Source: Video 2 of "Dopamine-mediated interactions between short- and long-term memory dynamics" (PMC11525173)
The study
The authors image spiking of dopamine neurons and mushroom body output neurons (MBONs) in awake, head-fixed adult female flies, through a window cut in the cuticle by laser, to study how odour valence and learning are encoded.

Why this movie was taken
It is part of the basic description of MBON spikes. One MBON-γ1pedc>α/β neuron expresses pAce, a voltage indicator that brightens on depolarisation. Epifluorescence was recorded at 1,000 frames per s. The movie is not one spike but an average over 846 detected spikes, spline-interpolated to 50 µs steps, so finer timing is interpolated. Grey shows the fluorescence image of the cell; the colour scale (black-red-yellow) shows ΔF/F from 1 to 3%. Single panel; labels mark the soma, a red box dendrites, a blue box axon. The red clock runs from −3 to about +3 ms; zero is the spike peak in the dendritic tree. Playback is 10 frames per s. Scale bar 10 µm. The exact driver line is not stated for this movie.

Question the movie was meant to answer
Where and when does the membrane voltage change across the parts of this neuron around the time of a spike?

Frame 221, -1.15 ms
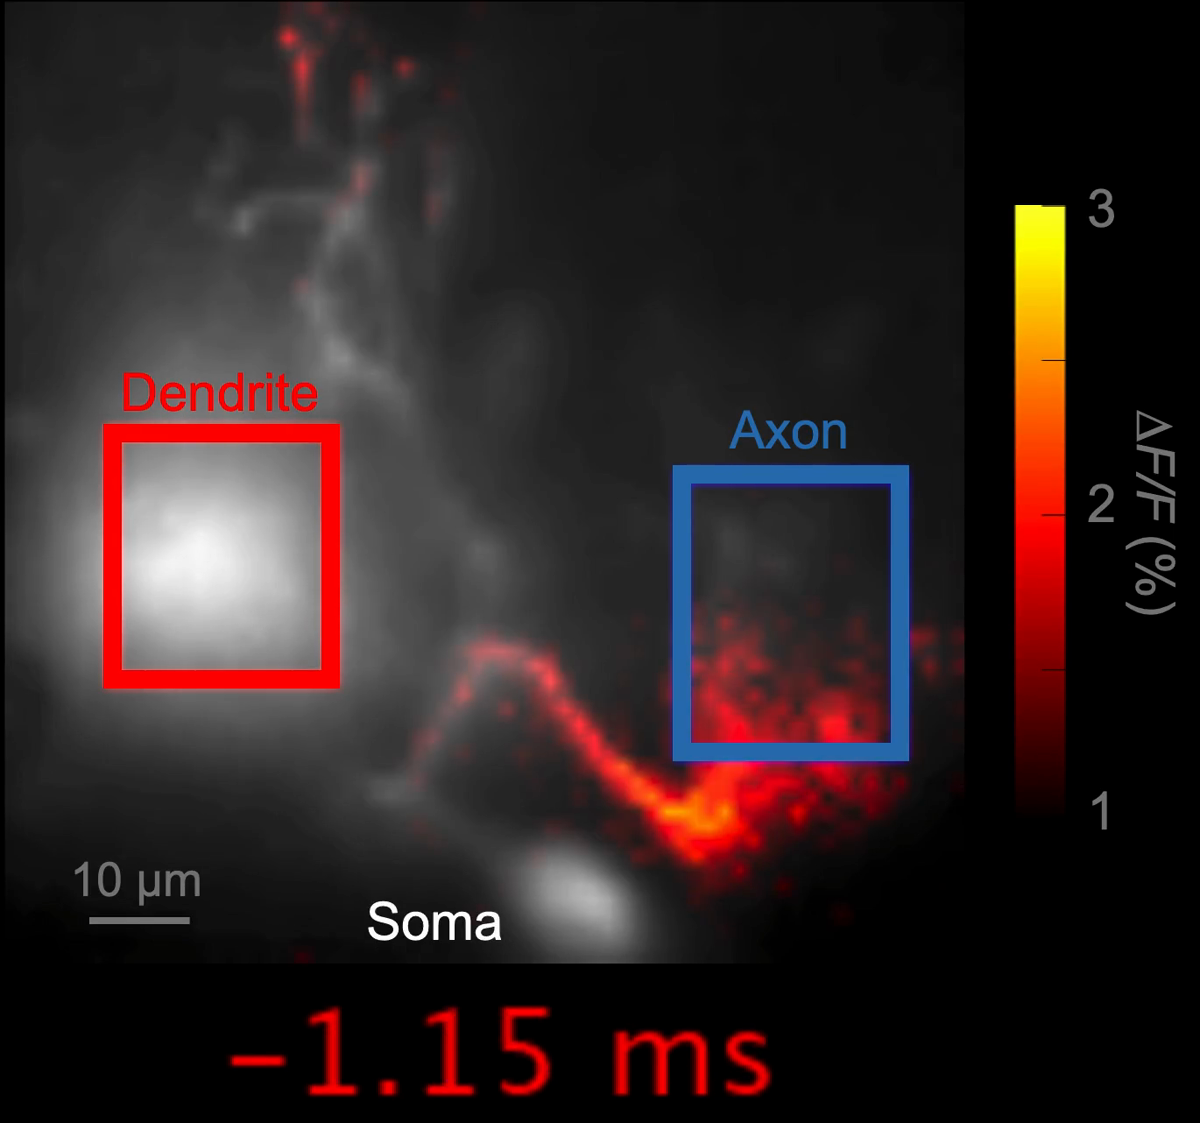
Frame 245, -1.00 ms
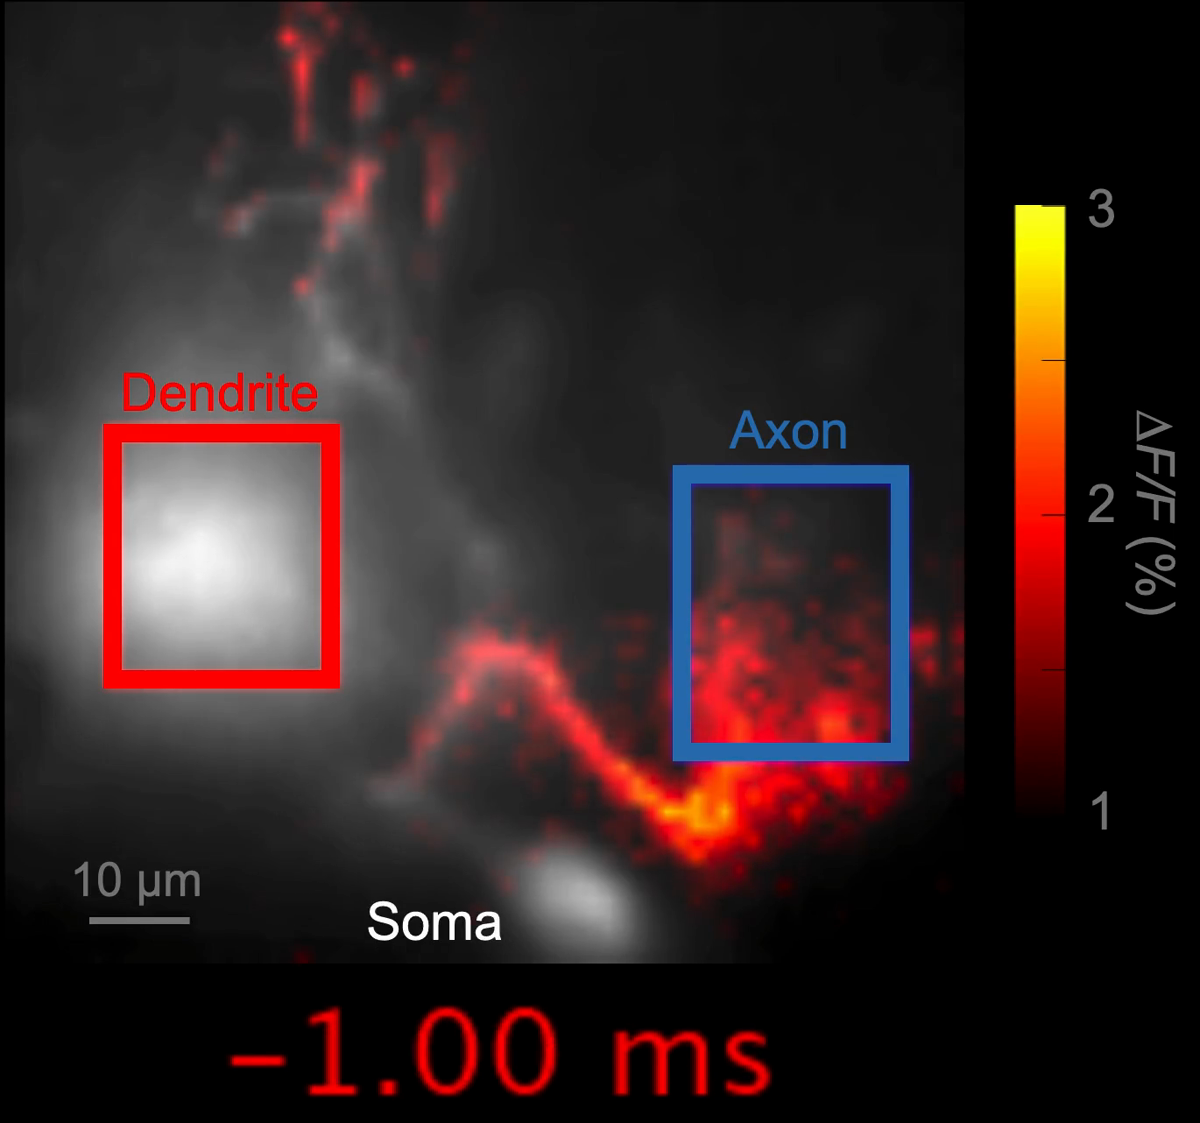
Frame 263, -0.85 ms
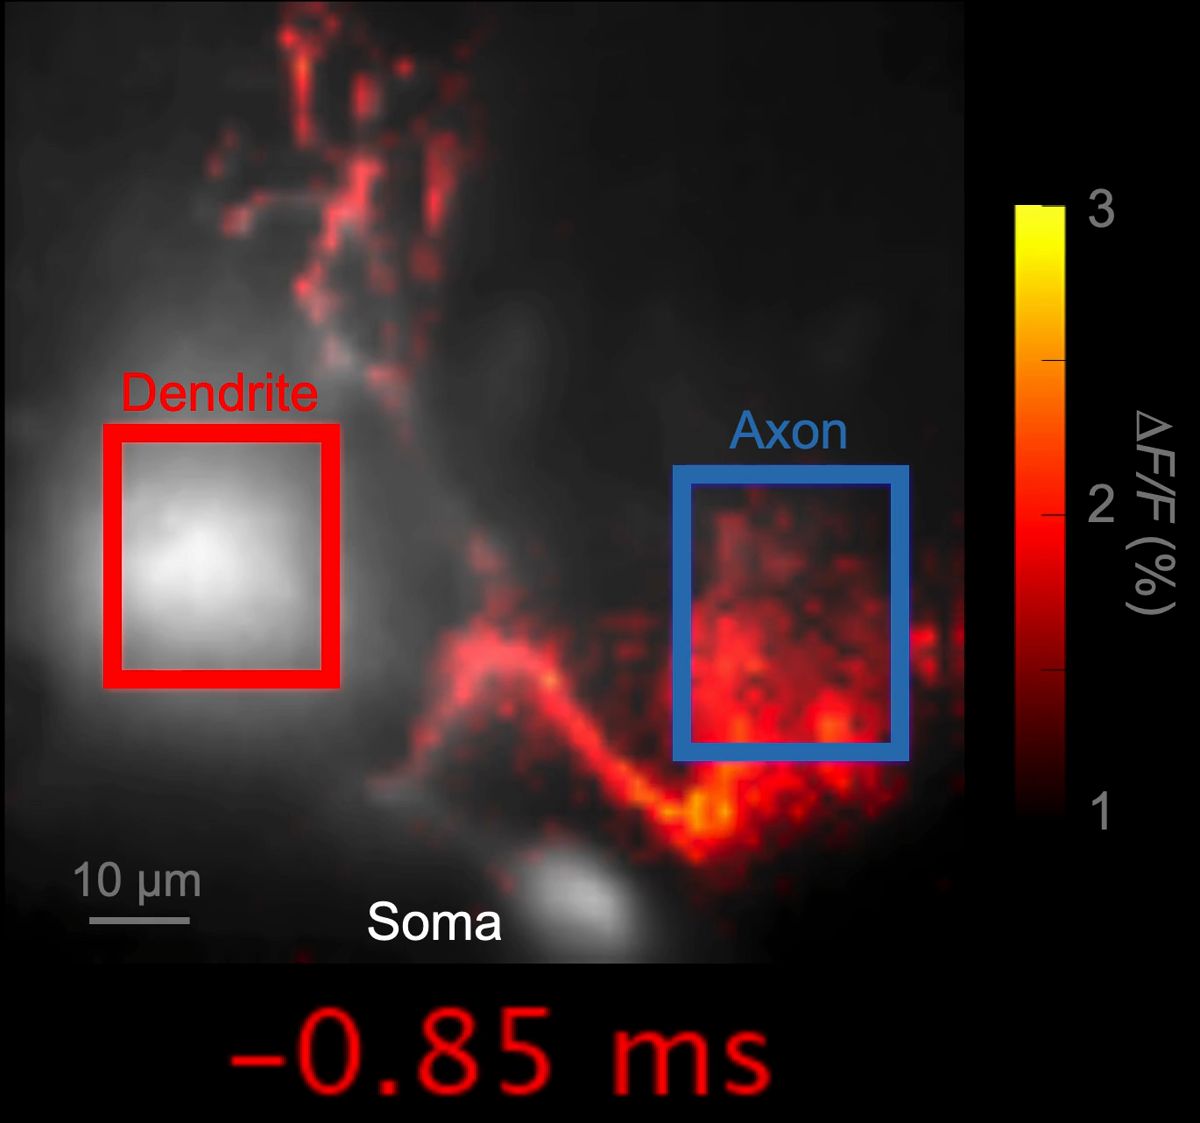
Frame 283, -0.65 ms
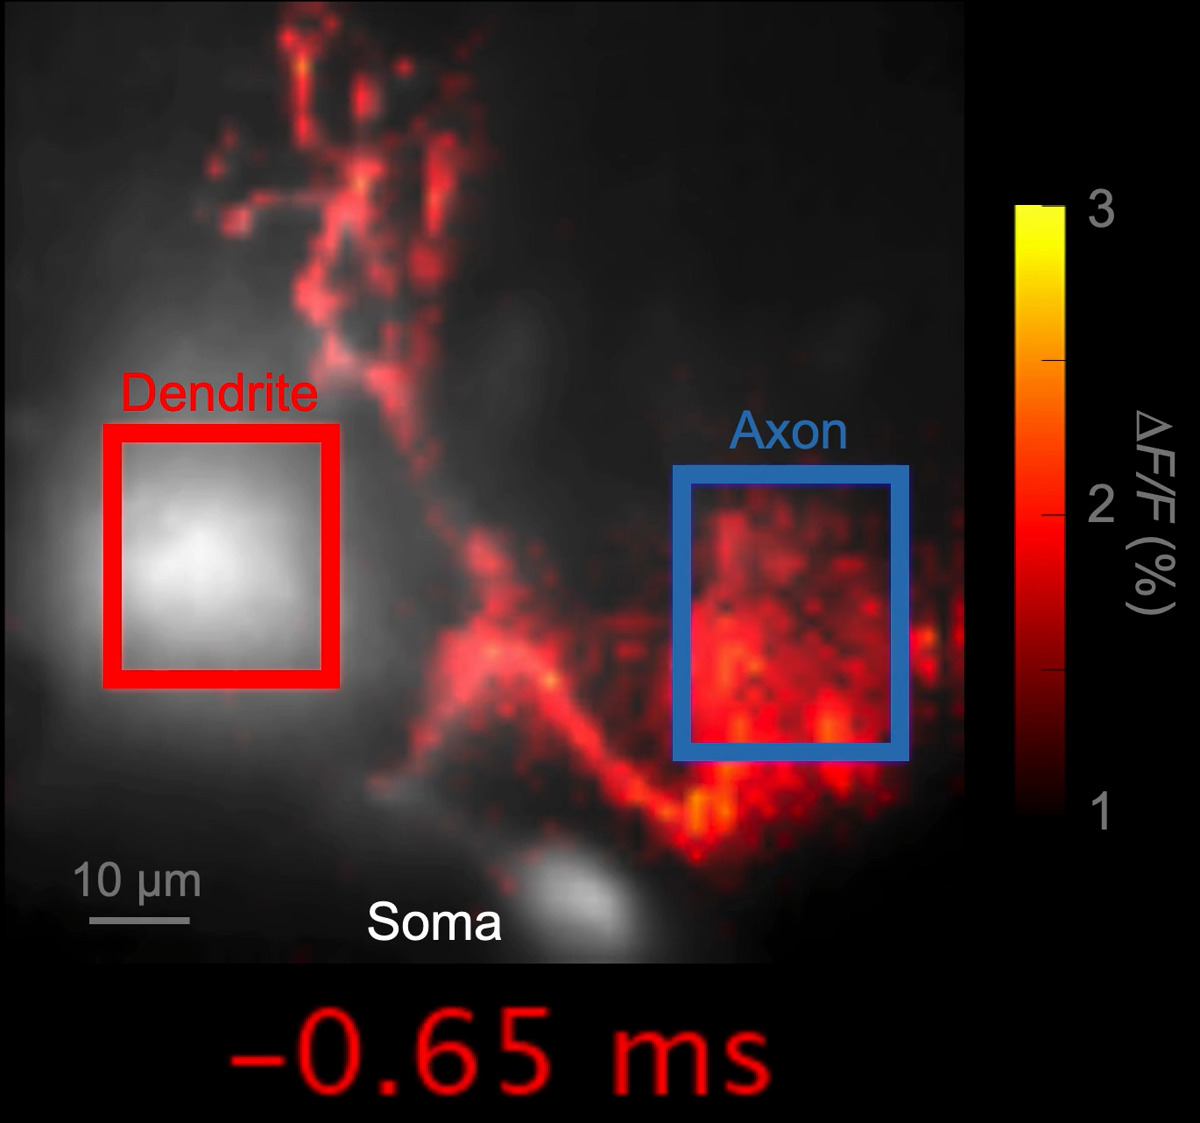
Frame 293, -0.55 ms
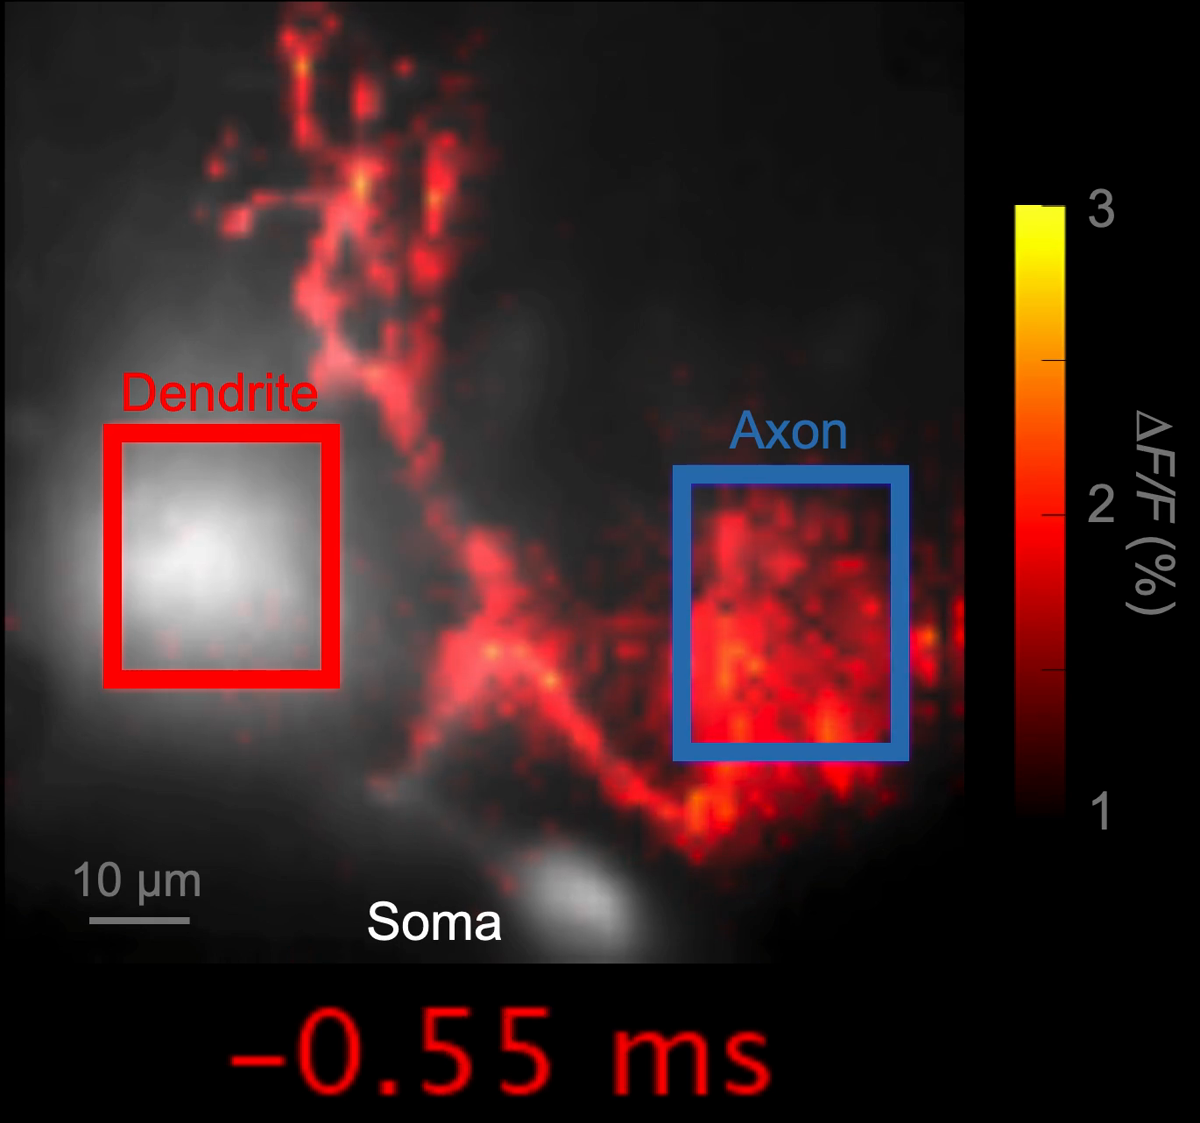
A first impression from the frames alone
The soma-side limb recovers before the arch that should feed it, at nearly the same clock time as the axonal junction at similar image rows. Seen: the lower soma-side limb rises above 1% around -1.15 to -1.0 ms and is mostly below it by about -0.40 ms, while the arch top, nearer the presumed source, stays strong until about 0 ms. The middle of its visible window is roughly -0.75 ms, close to the junction's roughly -0.9 ms. Inference: current entering this limb from the arch should not make it recover first. A smaller signal would shorten its window but should not move the middle earlier than the arch. This suggests that much of the displayed junction-to-dendrite lead comes from row-dependent sampling, leaving a smaller true lead. It is an internal control the notes did not use.

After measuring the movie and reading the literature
Camera row timing probably distorts a spike map
In one averaged movie of a fly neuron's spike, the branch towards the cell body appears to peak slightly before the arch that should feed it, probably because the camera samples image rows at different moments, which would also lengthen the apparent axon-to-dendrite delay by an uncertain amount.

The decisive test cannot be run: neither row timestamps, raw frames nor a rotated-camera movie are available, and the only other movie cannot resolve the order. Everything below rests on 1 movie of 1 neuron.

In this MBON an arched neurite joins an axonal junction, a limb towards the soma, and a neurite running upwards. A spike starting near the junction should reach the arch before the soma-side limb. The display shows the reverse: peaks run from -0.44 ms at the arch to -0.64 and -0.73 ms down the limb, though over the whole limb the median lead is only 0.09 ms. Thresholding does not cause it and three colour readouts agree. The observation is real but small, and the limb still lags the axonal limb at matched rows.

The limb alone is weak evidence. Light from the axonal limb reaches the gap at rows 690-715, though little at 740-765, where times are earliest. The stronger evidence is elsewhere. In the upper half, tissue farther from the junction peaks earlier (r = -0.84), opposite to conduction, and timing turns round near the image mid-row (row 464, 428-484). Three of 3 structures that can separate row order from conduction follow rows; across 11 regions, 9 have the predicted sign beyond 2 SD, but several would under conduction too. Row and path together explain 85% of variance. The upper-neurite slope, applied to the limb, cancels its lead over the arch.

Against this, slopes vary about six-fold, the dendrite box is shallow, the limb has a column gradient, and axonal or dendritic pixels above the mid-row show no significant reversal. A simple uniform row delay is therefore incomplete.

The junction-to-dendrite lead falls from 0.95 to 0.42-0.58 ms for plausible slopes, and to 0.30-0.76 ms over wider ones. A real axonal lead survives at every slope tried. Axon-first firing is thus not challenged: the paper's two boxes for this cell lie at similar heights and give -0.3 ms, and 4 of 4 MBON types show an axonal lead. What is doubtful is reading this movie as a travelling wave with exact branch order and onset.

Rolling readout of a Zyla 4.2 is the likely mechanism, but the mode is unstated, so this is inference. Sequential row capture is a known artefact; I found no mention of it in the source passages searched or in the relevant figures. I class this as a probable artefact.

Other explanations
1. Real multiple early sites (junction, soma limb, distal tufts) converging on the middle. For: non-uniform slopes. Against: needs the meeting line near the image mid-row and column-free isochrones in tufts and axon box; soma limb is still later than the axonal limb at equal rows. Not excluded without raw data. About 0.07.

2. Light from the early axonal limb bleeding into the soma limb. For: the gap between limbs carries strong overlay at row 690 (105-120 versus 127 in the limb) and row 715 (44-60 versus 77), and the limb's column gradient has the expected sign. Against: at rows 740-765 the gap falls to 8-19 and 1-8 (limb 48 and 22), yet those rows are earliest; it does not explain the upper half. My first report said no bridging signal; that was wrong for rows 690-715. About 0.07 as main cause of the limb order.

3. Threshold or small amplitude: tested and rejected. About 0.02.

4. Faster local repolarisation. Would shorten the tail, but the peak itself is earlier. Untested otherwise. About 0.03.

5. Rendering, spline or alignment to the dendritic peak. Blue-channel drop peaks near -0.1 ms in most regions whatever their red timing, so it reflects global rendering and was not used; R, R-G and R-B agree. About 0.01.

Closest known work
Nearest opened: PMC13289718 (abstract and introduction passages). Same: rolling-shutter cameras capture rows sequentially, distorting what is recorded. Differs: motion distortion, not voltage timing or interpolated spike maps.

PMC11525173 (source, opened in passages): same movie; reports axon-first back-propagation, not the limb order or a row delay.

PMC11884961 (opened): voltage in the axon initial segment at 40 kHz and back-propagating calcium at 10 kHz; avoids needing sub-frame interpolation; returned passages do not discuss shutter delay.

PMC4433181 (opened): model placing the spike initiation zone on a fly motoneuron axon 70 um past the last dendritic branch; same idea of distal initiation, different cell, no imaging.

PMC8970595 and PMC7456658: opened by keyword, no shutter text. PMC4117813 unavailable.

Left as new: only the measurement that this one movie's timing follows image rows. The artefact class is known; searches covered open-access titles and abstracts only.

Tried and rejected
First run failed on missing module and memory. Overlay grain gave 7 and 14 px peaks, ambiguous, so row time could not be derived from hardware. Amplitude/threshold tested and rejected. Pure distance and pure row models each rejected as sole cause. Blue-channel timing rejected as a global rendering effect; it showed no row gradient in the dendrite box, but it is equally flat in most of the regions where red timing varies. Video 1 unusable for sub-millisecond order. Corrected from my first report: absence of bridging light between limbs, and "no column gradient", which holds only for tufts, axon box and dendrite box.

